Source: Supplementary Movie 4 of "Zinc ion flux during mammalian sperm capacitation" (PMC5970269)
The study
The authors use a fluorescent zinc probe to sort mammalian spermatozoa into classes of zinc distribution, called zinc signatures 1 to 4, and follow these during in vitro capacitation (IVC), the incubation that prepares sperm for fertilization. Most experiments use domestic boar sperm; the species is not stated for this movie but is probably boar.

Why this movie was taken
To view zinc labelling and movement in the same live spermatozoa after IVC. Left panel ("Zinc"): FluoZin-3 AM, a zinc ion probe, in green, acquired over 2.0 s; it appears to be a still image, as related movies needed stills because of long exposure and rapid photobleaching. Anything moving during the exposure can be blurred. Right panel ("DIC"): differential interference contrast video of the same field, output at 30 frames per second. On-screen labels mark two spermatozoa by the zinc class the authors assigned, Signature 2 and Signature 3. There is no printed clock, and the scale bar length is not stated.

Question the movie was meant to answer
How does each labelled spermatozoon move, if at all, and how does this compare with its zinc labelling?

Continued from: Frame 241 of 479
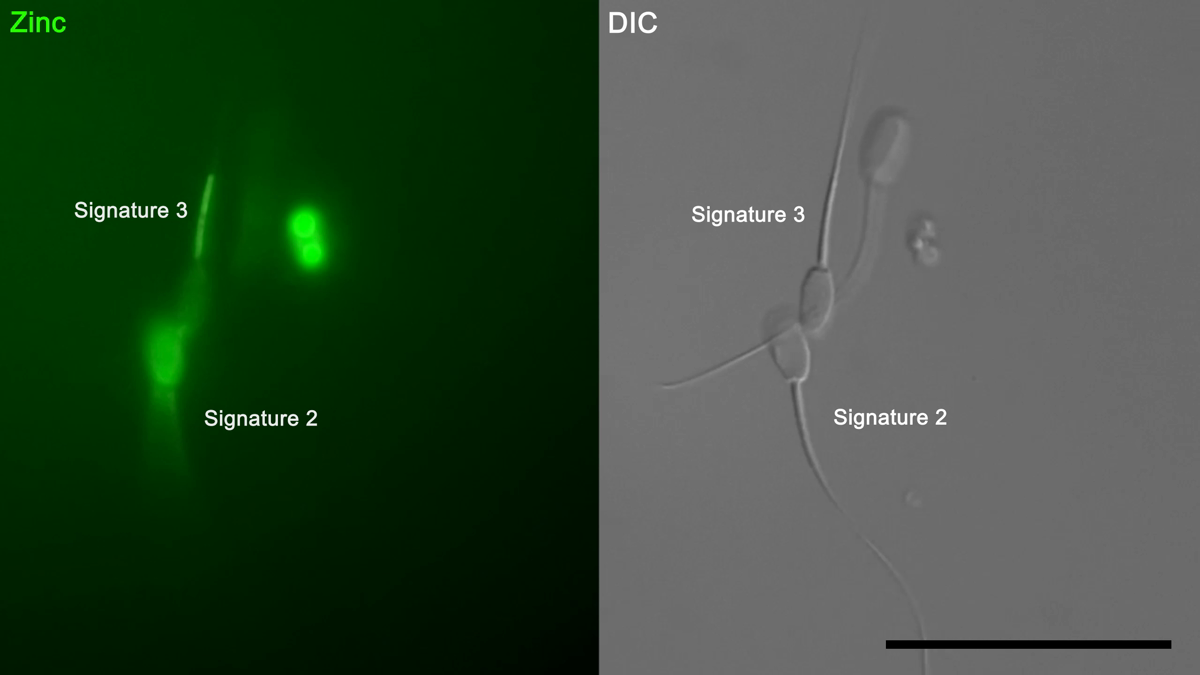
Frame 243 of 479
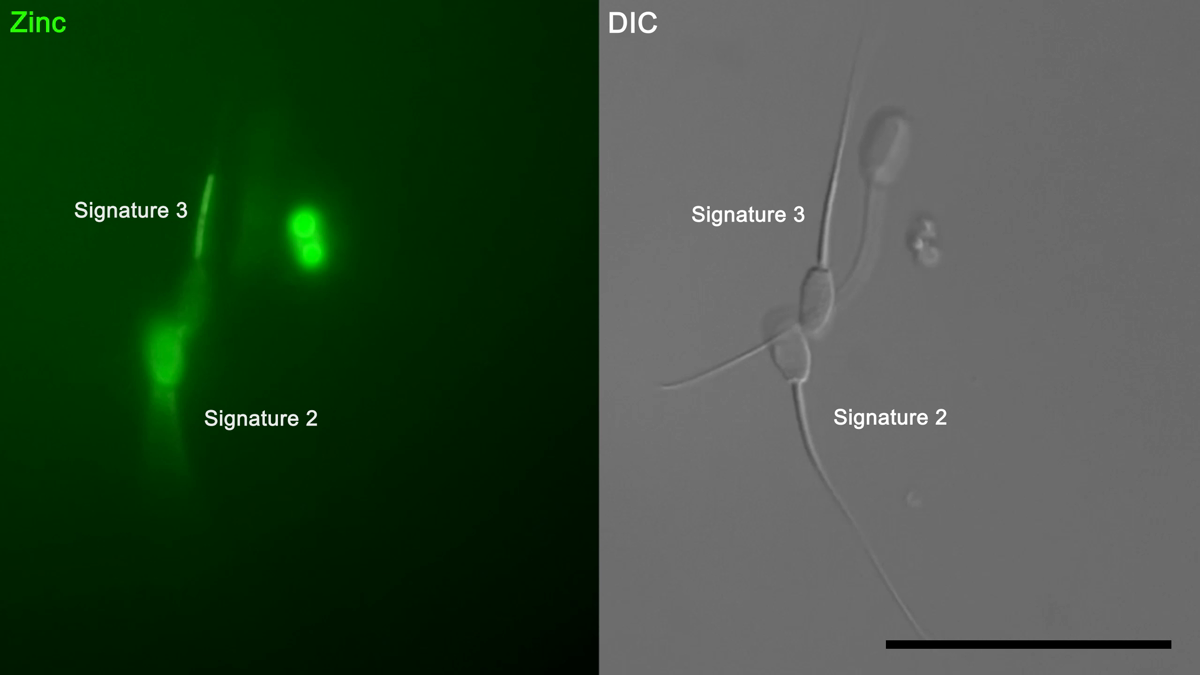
The signature 2 sperm's flagellum goes through two large, dynein-driven changes of shape in about 67 ms at playback speed, both inside the clip rather than across its seam. In the first frame the shallow S gives way to a smooth one-sided arc: its distal reverse bend is replaced by curvature toward the favoured side, while the proximal flagellum swings back slightly. One frame later the main bend sits just beyond the head and the distal tail is nearly straight. This fits a bend running toward the tip while a new one forms near the base, although a whole missed cycle could look the same. Part of the arc's distal tail is faint, probably from fast sweeping or a brief loss of focus.

The order is that of the opening frames, as the replay requires, so it adds no independent time. The signature 3 sperm remains inactive.

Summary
A sperm flagellum bends when dynein motors, using ATP, slide microtubules in the axoneme. From other work, zinc helps keep sperm quiescent, partly by inhibiting the proton channel HVCN1 [PMC7139966], and its loss accompanies capacitation. After IVC, the signature 2 sperm, with a zinc-rich head, beat throughout while its head stayed tethered against a neighbour. Its tail moved repeatedly through S shapes, smooth arcs, nearly straight forms and deep one-sided bends of up to about 60° between midpiece and distal tail. When the tail bent deeply the midpiece swung back toward the head's axis, and the head base rocked with it, so the beat gave no progress. Large changes took one frame, and bent and open forms sometimes alternated every frame, so the beat ran at about 15 per second or faster if playback is real time. The signature 3 sperm, with zinc mainly in its midpiece, stayed straight and still. The movie is a 60-frame clip played eight times: shapes repeat and field brightness jumps at frames 61, 121, 181 and every 60 frames after. Independent evidence is therefore about 2 s. The zinc panel is a still, so zinc loss was not observed.

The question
Partly answered. For these two cells the contrast is clear. The signature 2 sperm beats in place without swimming (frames 1–6, 32–35, 58–60 and 119–120), and its midpiece zinc signal is fanned, as expected if it also moved during the 2 s exposure. The signature 3 sperm shows no movement, and its midpiece zinc is sharp. Here, then, the sperm with more head zinc was the motile one. The authors' legend for such a pair calls the signature 2 beat hyperactivated and the signature 3 sperm post-capacitated. The deep, one-sided bends are compatible with the milder hyperactivation described in pig sperm, bending mainly to one side [PMC9019019], but 30 frames a second, a tethered head and no uncapacitated control here cannot establish it. Viability is also open: in bull sperm the full signature 3 state comes with propidium iodide entry into the nucleus [PMC7139966], so membrane damage or death could explain the stillness. One cell of each class cannot link signature to motility in general.

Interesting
First, the signature 2 beat is biased: the proximal tail curved toward one side in all 60 distinct frames, while the distal tail could bend either way. Calcium acting on dynein, intrinsic axonemal asymmetry or the tether could cause this. I am fairly sure of the bias, unsure of the cause. High-speed imaging of tethered and free sperm, with a calcium indicator and CatSper inhibition, would test it.

Second, the zinc fan spreads to both sides of the head's axis and is about twice as wide as the midpiece sweep seen in DIC, allowing for blur. The beat or the head's rocking may have differed during the zinc exposure, perhaps in response to the excitation light, or defocus may have widened the fan. The mismatch is clear; confidence in any cause is low. Simultaneous short-exposure zinc and DIC imaging would tell.

Third, a paired round body near the sperm is strongly FluoZin-3-positive. It could be a shed cytoplasmic droplet, a vesicle or a dye aggregate. The signal is clear, its identity a guess; zinc chelation and membrane or droplet markers would separate these.

